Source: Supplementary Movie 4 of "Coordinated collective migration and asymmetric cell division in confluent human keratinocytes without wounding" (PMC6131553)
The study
The authors culture confluent sheets of HaCaT cells, a human epidermal keratinocyte line, without making a wound. They remove serum to bring the cells into quiescence, then re-stimulate them and follow cell movement and division by live imaging.

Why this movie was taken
It tests the role of calcium, which is known to promote adhesion between epithelial cells. Confluent HaCaT cells stably expressing mCherry-Histone H2B (a nuclear marker) were starved for 48 h, then given serum-free CNT-Prime medium containing EGF and calcium at 0.07, 0.28, 0.56 or 1.12 mM (columns, left to right, as labelled). All were filmed in parallel in a multiwell plate. Top row: transmitted-light view. Bottom row: mCherry-labelled nuclei with particle tracking overlaid; magenta circles mark detected nuclei and coloured lines are their tracks (the colour code of the lines is not stated). Filming began 1 h after stimulation; the printed clock runs from 60 to 1628 min, about 32 min per frame over 50 frames (the legend says 16 min). No scale bar.

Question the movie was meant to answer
Does calcium concentration affect how fast the cells move, or how their movements relate to those of their neighbours?

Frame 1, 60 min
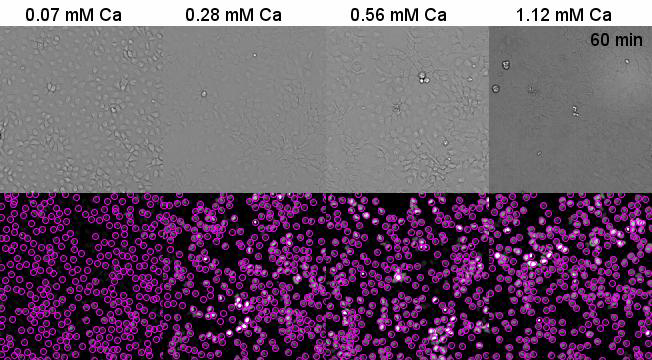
Each well holds a confluent, unwounded sheet of HaCaT keratinocytes, which 48 h without serum should have made quiescent and which EGF has now been stimulating for an hour. In epithelial cells generally, EGF receptor signalling through ERK and Rac drives protrusion and cell-cycle re-entry, while extracellular calcium stiffens the cadherin ectodomains so that they can bind between neighbours. Those junctions, tied to actin, pass pulling forces from cell to cell. The calcium series therefore asks whether adhesion sets how fast cells crawl, how well neighbours align, or both.

At 0.07 mM the cells stand out individually, with visible outlines, as expected if weak cadherin contacts leave them less tightly apposed. At 0.28 and 0.56 mM flat areas alternate with patches of more distinct, elongated cells, and at 1.12 mM the sheet is almost featureless, consistent with flat, closely joined cells, although focus and illumination also differ. The few bright, rounded cells are probably dying or loosely attached, since division this early would be unexpected.

H2B marks closely spaced nuclei in every well, somewhat unevenly. No track lines are evident yet, so this frame is the starting arrangement and says nothing about speed or coordination.

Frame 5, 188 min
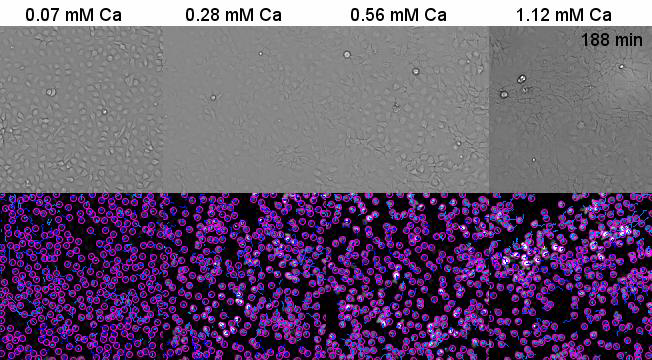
The keratinocytes have barely begun to move three hours after stimulation: cell outlines in all four wells shift by only about a seventh of a nuclear diameter per 32 min, even though tracks one or two nuclear diameters long now trail some nuclei. EGF has been present for hours, so the cells are probably still rebuilding the machinery for crawling. In sister experiments with serum, HaCaT sheets leaving quiescence first amplify contractile sites and displace only after 5 to 8 h (PMC9371707).

At 1.12 mM the sheet changes differently from the others. Nuclei gather into a dense band while the nucleus-poor zones beside it roughly double in area, and some short tracks point toward the band. Cells joined by cadherins probably contract together here, pulling the sheet tight in one place and stretching it in another; tension was not imaged. At 0.07 mM nuclei stay evenly spread, as weak contacts would allow.

Elongated cell outlines also emerge at 1.12 mM, so the earlier featureless look was a transient state or focus effect. At 0.56 mM one cell swells at 156 min and is fully rounded at 188 min, either entering mitosis or dying; another has stayed rounded since 92 min.

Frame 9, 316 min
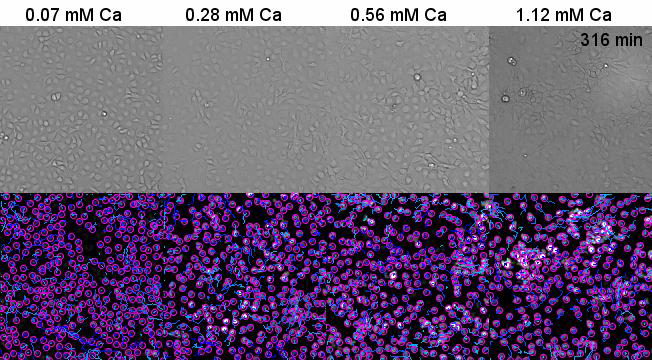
The keratinocytes are only now leaving their quiet phase: steps start to lengthen toward 316 min, modestly in all wells, and tracks reach several nuclear diameters for some cells. Movement is still mostly individual. Neighbours a few cells apart share a heading, but cells more than about five nuclear diameters apart do not, at any calcium level. Protrusion therefore seems to restart before order spreads, as expected if cells must first move and then turn with one another.

At 1.12 mM the dense band resolves into separate compact clusters, with neighbouring tracks above running side by side, while the nucleus-poor zones beside it begin to fill again. The early gathering is probably easing as cells become motile. At 0.56 mM a small group leaves nearly parallel tracks. At 0.07 mM small groups also share a direction, so low calcium does not abolish local coordination; residual cadherin binding or crowding could explain it.

The cell rounded at 0.56 mM at 188 min has flattened by 220 min, and another is rounded only at 252 and 284 min. Such brief rounding would suit mitosis, but no daughters are resolved.

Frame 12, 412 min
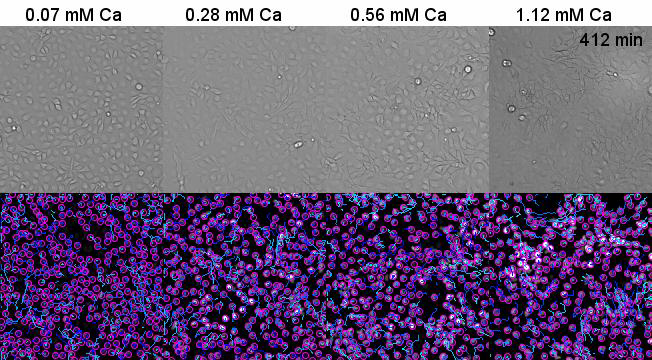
The keratinocytes are speeding up, and at 1.12 mM the early crowding relaxes as they do. Steps have roughly doubled since the first three hours, and the crowded cluster draws out into a looser chain of nuclei while a second cluster stays dense. The nucleus-poor zones that opened beside them stay largely refilled. Crowding therefore looks reversible: junction-linked cells probably crawl or are pulled back out as contraction gives way to migration, although pressure within the cluster could also drive the spreading. Away from both clusters, a group of nuclei extends a bundle of nearly parallel tracks.

Aligned movement is still local everywhere. Neighbouring tracks run together at 0.28 mM, and at 0.07 mM they lengthen in several areas, so weak adhesion permits substantial travel.

One 0.56 mM cell and a few at 1.12 mM have now stayed rounded for about five hours or more, which favours dying or loosely attached cells over mitosis. A second 0.56 mM cell, newly rounded at 412 min, could instead be entering division. A bright paired body newly seen at 0.28 mM could be a division too, but this frame cannot establish it.

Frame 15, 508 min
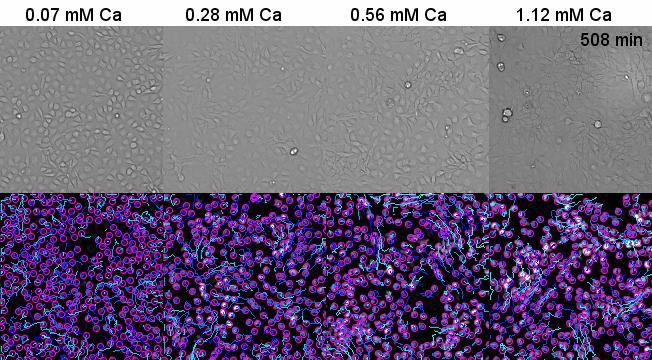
The keratinocytes are accelerating sharply and organising into broader streams, most clearly at 0.56 mM, where steps nearly double within about an hour and scattered tracks become a wide sweep of long, nearly parallel paths. At 1.12 mM the crowded cluster loosens, although a compact pocket of nuclei remains, and a new aligned bundle forms beside it. Aligned groups also lengthen at 0.28 mM, whereas 0.07 mM cells also speed up but along shorter-range, more varied directions. Stronger cadherin coupling probably spreads a shared heading over more neighbours without being needed for movement, though regional density could contribute. The delay of seven to eight hours after stimulation, similar in all wells, suggests that the growth signal rather than calcium sets when the sheet becomes mobile.

At 0.56 mM some elongated cells point toward a common focus, as if pulling on or crowding into it.

The 0.56 mM cell that rounded at 412 min becomes a pair by 476 min and a flatter, elongated pair by 508 min, probably a division. The bright paired body at 0.28 mM stays rounded for 96 min, making ordinary division less likely there.

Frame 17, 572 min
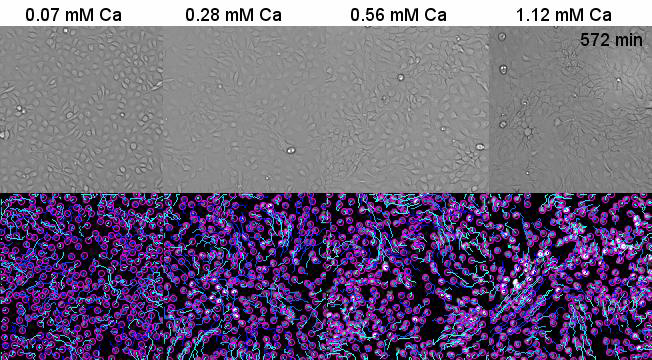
The 1.12 mM keratinocytes are consolidating neighbouring movements into a longer, wider stream: tracks that ran side by side at 508 min now form a diagonal sheaf, with many nuclei keeping nearly the same axis. A compact pocket of nuclei persists along its flank, as slower cells beside a fast stream would.

Elongated cells also radiate from a rounder cell there, and a similar star-like convergence sharpens at 0.56 mM. Junctional tension probably draws cells toward these points, though inward crawling would look alike. Nearby nucleus-poor areas widen at 0.56 mM without an obvious torn edge, consistent with cells spreading thin.

Aligned tracks also lengthen at 0.28 mM, and those at 0.07 mM grow while staying more mixed in direction. Calcium thus seems to affect coordination more visibly than the ability to move: only at 0.56 and 1.12 mM do cells five or more nuclear diameters apart now tend to share a heading.

The bright body at 0.28 mM, still rounded after about 160 min, is probably dying or arrested.

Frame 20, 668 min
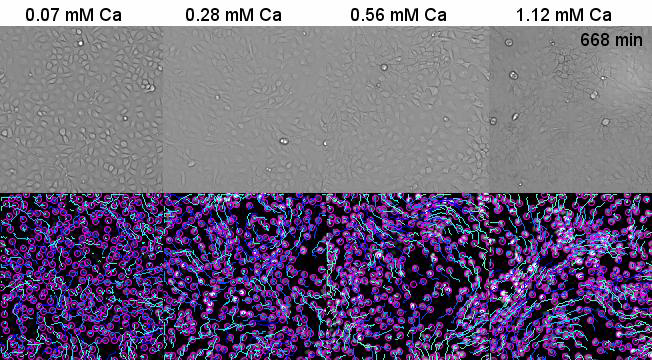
The keratinocytes are now steering as groups, with streams bending and linking up. At 1.12 mM, cells beside the diagonal sheaf, whose tracks ran steeply at 572 min, swing round until their paths sweep nearly parallel to it, and a further aligned stream extends above. At 0.56 mM, long tracks curve around a nucleus-poor region, suggesting a developing swirl. Junctional pulling probably turns each cell toward its neighbours' heading, although crowding could also guide streams along one another.

The star-like convergence at 1.12 mM fades between 604 and 636 min, whereas the one at 0.56 mM shifts but persists. Such foci may therefore be temporary tension or crowding points, though lost focus could contribute to the fading.

Tracks at 0.28 mM form local arcs; at 0.07 mM they remain tangled and nuclei more even. This strengthens the link between calcium and coordination range, without ranking speeds. Two large cells newly rounded at 1.12 mM at 668 min, one of them already two-lobed, suit mitosis, although detachment is possible.

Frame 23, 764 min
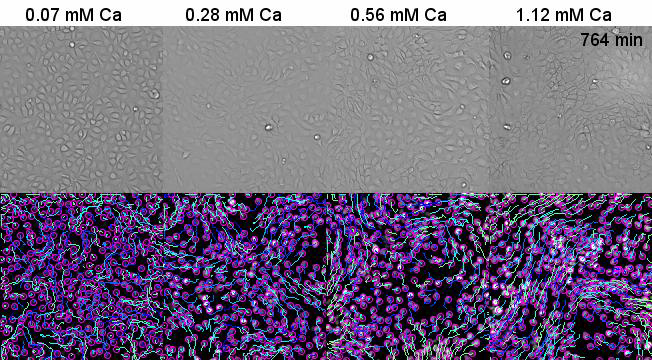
The 1.12 mM keratinocytes are merging separate streams into a flow that spans much of the field. Cells above the diagonal sheaf, whose paths were short and steep at 668 min, now leave long, parallel tracks that bend into it, while a second stream curves along its flank. Cadherin junctions probably spread a common heading between streams, though crowding could also channel them. Crowded nuclei coincide roughly with a widening network of distinct cell outlines, suggesting that packed cells narrow or pile up where flows meet.

At 0.56 mM, flow still skirts the sparse region, but scattered nuclei now break up the gap, so the swirl I suggested has not clearly matured. Arcs lengthen at 0.28 mM. At 0.07 mM small bundles also emerge, but they turn and cross over short distances; weak adhesion seems to limit the range of coordination rather than prevent it.

Several rounded 1.12 mM cells persist throughout, favouring death or loose attachment. The two that rounded by 668 min behave differently: the two-lobed one is gone by 700 min, and the other probably becomes an adjoining pair by then and has flattened by 732 min. Both courses suit division, so the stimulated sheet probably divides while it flows.

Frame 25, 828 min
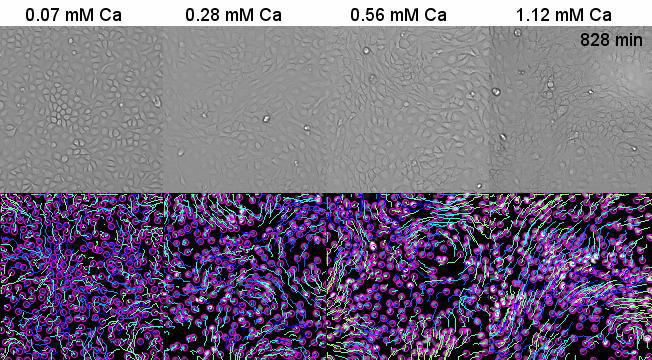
The 0.56 mM keratinocytes now curl their stream into a partial vortex. Tracks that skirted the sparse region at 764 min bend round it by 796 min and form nested arcs by 828 min, enclosing slower or less directed nuclei. The swirl I doubted last time is therefore developing. A sheet with no free edge has few outlets, so cells that follow their neighbours probably turn back on themselves; junctional coupling or simple crowding could sustain this.

Concentric arcs also tighten at 0.28 mM, so rotation does not need the highest calcium. At 1.12 mM the broad diagonal flow persists, with paths beginning to curve beside it.

At 0.07 mM a compact cobblestone patch appears at 828 min, near short, crowded tracks. These cells are probably being packed locally, though a focus change may sharpen their outlines. Their neighbours' headings still mix over short distances.

The rounded 0.28 mM body persists, apparently for over six hours, strengthening death or arrest.

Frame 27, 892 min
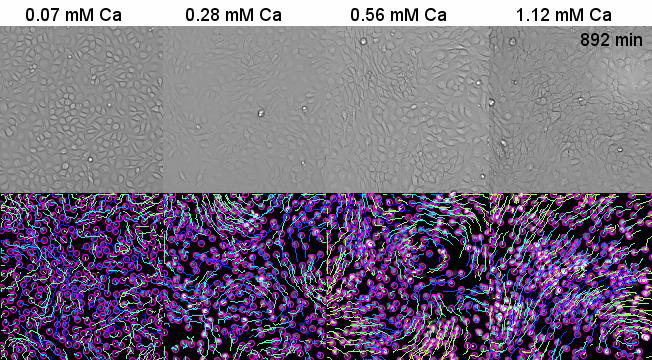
The 1.12 mM keratinocytes now carry a second kind of order beside their broad flow: paths that were only starting to curve at 828 min wrap into nested arcs around a small group of nuclei, while the diagonal stream keeps its axis. The 0.56 mM vortex also persists, its arcs still enclosing a sparse centre, and a separate bundle of aligned tracks below it lengthens. Rotation lasting over an hour suggests that cells hold their heading relative to neighbours, probably through junctional pulling, with confinement by surrounding cells an alternative.

Packed 1.12 mM cells show a clearer cobblestone of polygonal outlines where nuclei are crowded within the flow. They are probably compressed there, yet keep moving together.

At 0.07 mM the compact patch stands out most at 860 min and is faint again at 892 min, but the whole well sharpens and softens with it, so focus rather than loosening probably explains the change. Neighbouring paths there still turn and cross, and the local pattern of cell outlines is hard to follow from one frame to the next. Cells at low calcium probably keep changing neighbours as they travel, without a field-wide heading.

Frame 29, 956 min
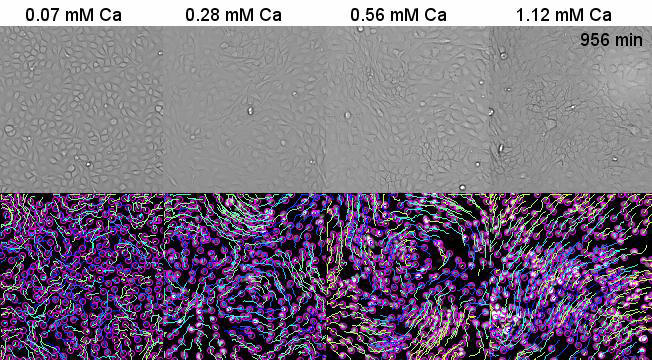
The 1.12 mM keratinocytes are trading rotation for through-flow. The nested arcs that wrapped a small group of nuclei at 892 min open by 924 min and become a fan of nearly parallel paths by 956 min, joining the broad diagonal stream, so that vortex lasted only an hour or so. Long aligned tracks also occupy more of the sparse band between the upper stream and the crowded one. A strong shared heading, probably passed through junctions, may override local turning, although the vortex centre could also have drifted out of view.

At 0.56 mM nuclei partly fill the sparse vortex centre and its arcs break up, while the aligned bundle below persists. At 0.28 mM, by contrast, arcs round a central group become more complete, so calcium does not simply set whether cells swirl. The 0.07 mM cells still follow short, crossing paths.

A cell newly rounded at 0.56 mM could be entering mitosis or detaching.

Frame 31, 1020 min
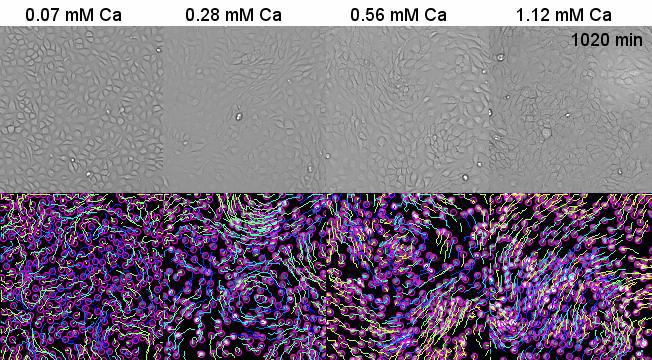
The keratinocyte flows are mostly holding their patterns while cells redistribute within them. At 0.28 mM, arcs around the central group now form a nearly complete ring, beside the older nested arcs. In a sheet without a free edge, cells following their neighbours probably recirculate, so this intermediate calcium level supports lasting rotation. The persistent rounded body there drifts steadily over 64 min, probably a dead or loosely attached cell carried by the sheet beneath.

At 1.12 mM the shared diagonal stream continues. A tight clump of nuclei at its flank, still compact at 988 min, spreads out by 1020 min; junctional pulling may be drawing it into the flow, although relief of crowding would look similar.

At 0.56 mM a small group advances together into the sparse region, leaving short parallel tracks, while the larger aligned bundle persists. One rounded cell there disappears by 988 min without resolved daughters. At 0.07 mM headings remain mixed, so 17 hours have not produced long-range order.

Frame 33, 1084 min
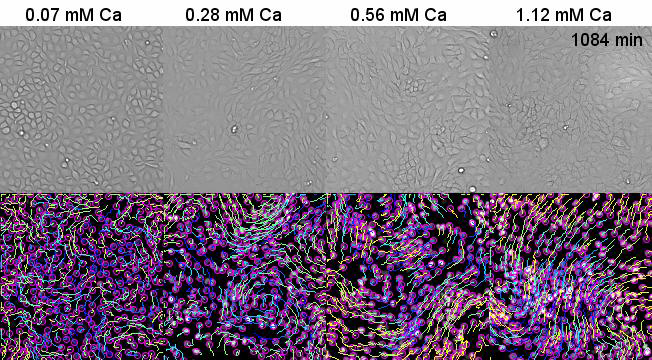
The 1.12 mM keratinocytes are now driving their upper stream into the crowded band rather than alongside it. Tracks trailing behind the upper nuclei steepen and lengthen toward the band, where nuclei pack more tightly by 1084 min, while the sparse zone between is crossed by parallel paths. Cells there probably arrive faster than their neighbours clear space; junctional pulling could gather them too, though pressure from behind would look alike.

At 0.56 mM a group whose headings were tangled at 1020 min lines up and advances into the sparse region. Below, separate bundles join into one long curved stream, so neighbours probably keep recruiting one another even after the vortex broke up.

The 0.28 mM ring loosens slightly but its arcs persist. At 0.07 mM, cobblestone patches of rounder cells appear at both sides of the field, so packing recurs without producing a shared heading, although focus may contribute. One rounded 0.56 mM cell persists throughout, favouring death or loose attachment.

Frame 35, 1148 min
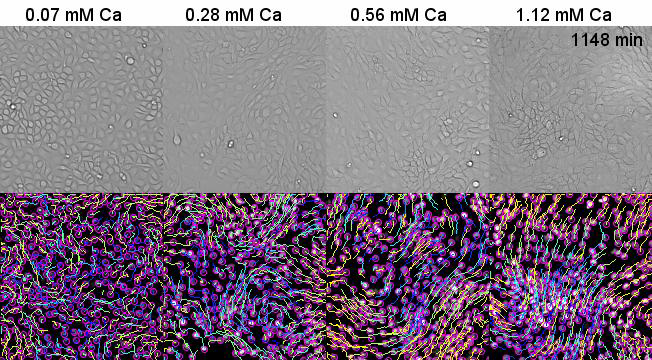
The 0.28 mM keratinocytes are now feeding their rotation into a stream. The ring is still clear at 1116 min, but by 1148 min its flank straightens into a fan of long, nearly parallel tracks, while tighter arcs persist beside it. The older nested arcs above also open out. With no free edge, swirling and streaming probably interconvert as neighbours realign; junctional pulling or displacement by the adjacent flow could do this. The long-rounded body drifts roughly along the fan's axis, supporting passive carriage.

At 1.12 mM, the upper stream keeps running into the crowded band, and the packed cells show a sharper polygonal mosaic. Compression there now seems sustained, although focus could help. At 0.56 mM, the group advancing into the sparse region keeps its alignment as the curved stream below persists.

The 0.07 mM cells still cross paths, and their right-hand cobblestone patch becomes less distinct. Newly rounded cells at 0.07 and 0.28 mM could be entering mitosis or detaching.

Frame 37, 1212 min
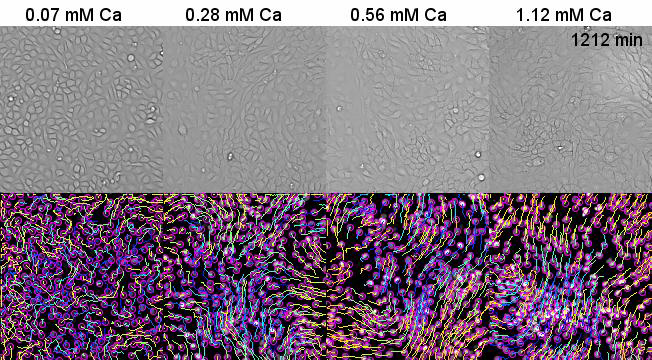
The 0.28 mM keratinocytes have given up most of their rotation: the tighter arcs still circling beside the fan at 1148 min open out, and by 1212 min their cells leave steep, roughly parallel tracks that merge with the fan. The nucleus-free gap at its end also fills, so the stream probably carries or pulls cells into thinly occupied space. The long-rounded body again drifts along this axis.

At 0.56 mM, the upper group's tracks lengthen and come nearly into line with the lower stream, while a nucleus-poor pocket widens along their flank. Cells leaving it faster than neighbours replace them would do this without tearing the sheet. One of three clustered rounded cells disappears, without resolved daughters.

The upper 1.12 mM stream still enters the crowded band. The polygonal mosaic looks softer by 1212 min, but the nuclei there stay nearly as closely packed as at 1148 min, so compression is sustained and the softer outlines are probably a focus effect. Cells seem to keep arriving about as fast as others leave. At 0.07 mM, tracks remain short, curling and crossed.

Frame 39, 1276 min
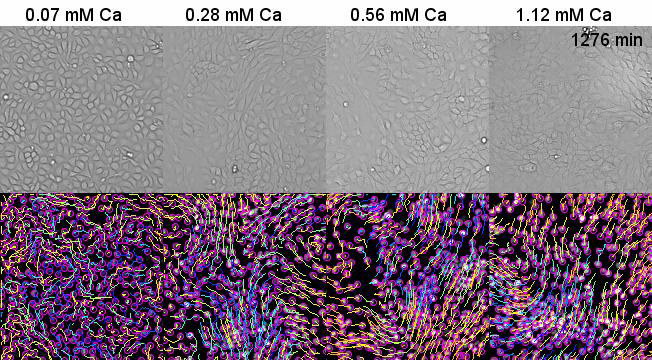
The keratinocytes are making streams meet and turn instead of widening a single flow. At 0.28 mM, paths above the fan straighten into an upright band whose cells run toward the fan, while neighbouring cells arch in from the side, so streams now merge and turn around a shared region. With no free edge, cells that follow their neighbours must turn where flows meet; junctional pulling or simple pressure could bend them.

At 1.12 mM, cells arriving down the steep stream turn aside at the crowded band and leave it sideways, drawing nested arcs behind them. The crowding that lasted through 1212 min eases as they go and the polygonal mosaic fades, so this side exit probably relieves the compression that the incoming stream built up.

At 0.56 mM, the joined upper and lower streams hold and some nuclei now dot the sparse pocket, so its widening has stalled. The two remaining rounded cells persist and drift together along the stream axis, favouring dead or loosely attached cells carried passively. At 0.07 mM, cells still curl and cross paths, with a small rounder cluster forming locally.

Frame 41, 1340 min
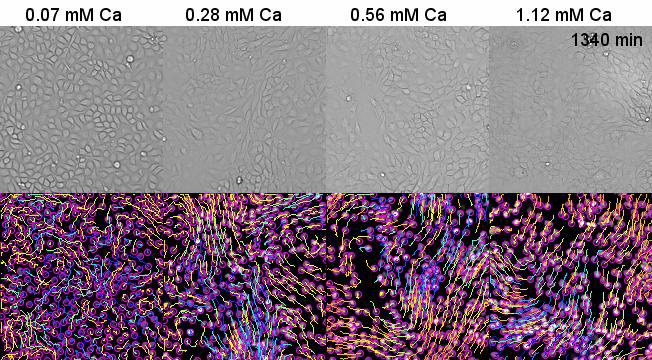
The 1.12 mM keratinocytes are pulling apart at their own turn, thinning the sheet where two streams diverge. The nested arcs sharpen and a nucleus-poor wedge opens between them and the steep stream: on one side cells move off sideways and curve back, on the other they keep running along the steep axis. Neighbours probably stretch to cover the space, since no torn edge is evident. A rounded cell drifts steadily along the steep stream's axis, as a passive rider would.

At 0.56 mM the streams hold, and the sparse pocket remains open and lengthens. The two rounded cells are carried out of view, which leaves their fate unknown.

At 0.28 mM the arched paths beside the fan straighten into a diagonal stream. At 0.07 mM a cobblestone patch sharpens again while tracks nearby stay short and mixed: packing without a shared heading, although focus may contribute.

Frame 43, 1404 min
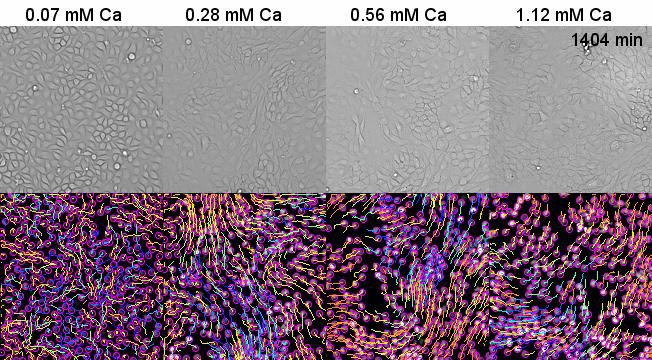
The 0.56 mM keratinocytes are carrying a crowded group within their stream instead of dispersing it. A tight clump of nuclei coincides with a polygonal mosaic of cell outlines, and both shift together along the stream, with long parallel tracks trailing behind. Junctions probably hold these neighbours together, although slower cells ahead could also keep them packed. Across the sparse pocket, cells on the far bank advance inward and the gap narrows, probably as they pull or spread into thinly covered space. A rounded cell drifts more slowly in the same direction.

At 0.28 mM the upright band lengthens and bends smoothly into the diagonal stream, so headings now extend across much of the field. A rounded body, probably the long-lived one, is carried to the field edge.

At 1.12 mM the cells begin to slow: steps fall by about a fifth from 1276 min while neighbours keep a common heading. The nested arcs shorten and flatten, yet cells still leave the crowded band sideways, and the wedge is more scattered. At 0.07 mM two rounded cells barely shift while another moves sideways, matching the mixed tracks and lack of a shared flow.

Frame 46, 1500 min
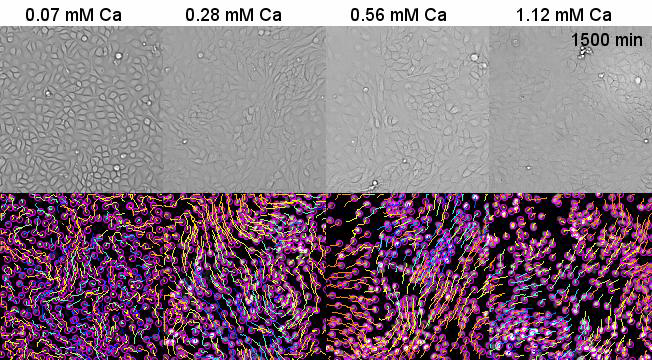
The 0.28 mM keratinocytes are curling part of their long stream back into rotation. The bend where the upright band met the diagonal stream starts to close at 1468 min, and by 1500 min nested arcs surround a small group of nuclei while the upper paths arch over. The rest of the stream keeps one heading across most of the field. As a vortex had already opened into streams here, the two states probably interconvert when cells following their neighbours meet opposing flow, with crowding another possible cause.

At 0.56 mM the carried clump loosens as its tracks tilt from steep to diagonal, so its cohesion was less lasting than I implied. Far-bank cells keep advancing in nearly parallel ranks, and the sparse pocket shrinks further, consistent with pulling or spreading into thinly covered space.

At 1.12 mM the cells keep slowing, to roughly 60% of their fastest steps, which shortens their tracks; nucleus-poor areas lie between crowded groups. Neighbours still share a heading, so the sheet is losing speed rather than coordination. Stronger junctions or fading stimulation could brake it. At 0.07 mM a small bundle lengthens, but surrounding paths still cross beside rounder, cobblestone cells.

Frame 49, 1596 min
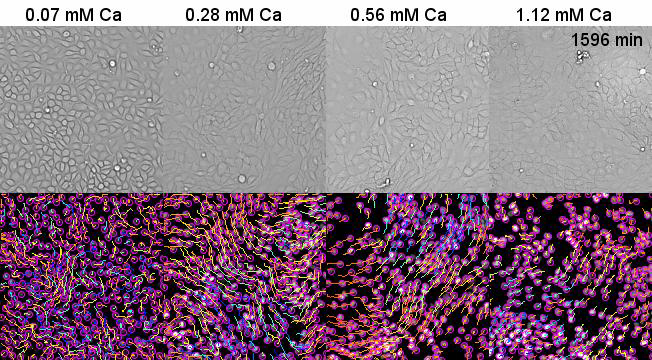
The 0.28 mM keratinocytes do not complete the vortex they were curling into. The nested arcs, still recognisable at 1532 min, open out, and by 1596 min their cells leave sideways or diagonal tracks that join the upper stream. Cells probably realigned with the stronger neighbouring flow. Two large cells newly rounded there could be entering mitosis or detaching.

At 0.56 mM the upright bundle fans out and tilts while the far-bank ranks follow into the space it leaves, and together they largely close the pocket between them. Small rounded cells and debris drift along with the streams. Nuclei thin out behind the far bank, so closing one gap stretches the sheet elsewhere.

The 1.12 mM cells have slowed to little more than a third of their fastest steps, and polygonal outlines spread while a crowded cluster persists. The 0.07 mM cells have slowed less, whereas those at 0.28 and 0.56 mM keep most of their speed. Stronger junctions at high calcium could act as a brake, but slowing at the low extreme as well argues against adhesion alone setting speed; fading stimulation or local crowding could contribute.

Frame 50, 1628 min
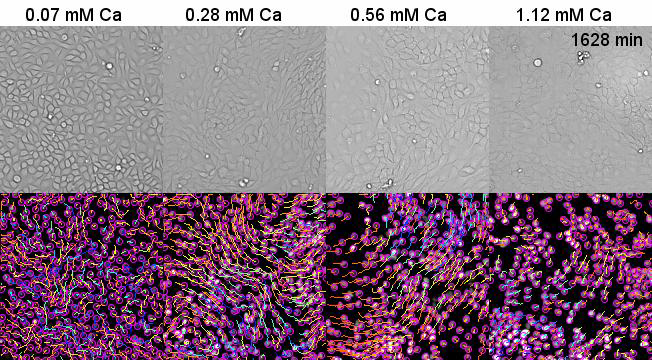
The keratinocytes end the movie still migrating, about 27 hours after stimulation, but the wells now differ in two separate ways: how far a heading is shared, and how fast the cells go. At 0.56 mM, nuclei on the far bank step away from the sparse edge while those in the neighbouring bundle move obliquely or upright, with tails trailing behind both, so they form one turning stream. Cells probably follow and pull on those ahead, thinning the sheet behind them.

At 0.28 mM, long tracks still bend together across much of the field. The two large rounded cells seen there at 1596 min are each replaced by a small pair or cluster of bright bodies, probably divisions within the moving sheet, though fragmentation is possible. A cell newly rounded at 1.12 mM has no resolved outcome.

Tracks stay short at 1.12 mM around a persistent crowded cluster because the cells are slow, yet neighbours still lean the same way, so high calcium has not undone coordination. At 0.07 mM cells are somewhat slower than at their peak and paths still cross, with at most a faint common drift. Calcium thus seems to extend coordination throughout, while strong adhesion or differentiation may eventually slow the sheet.

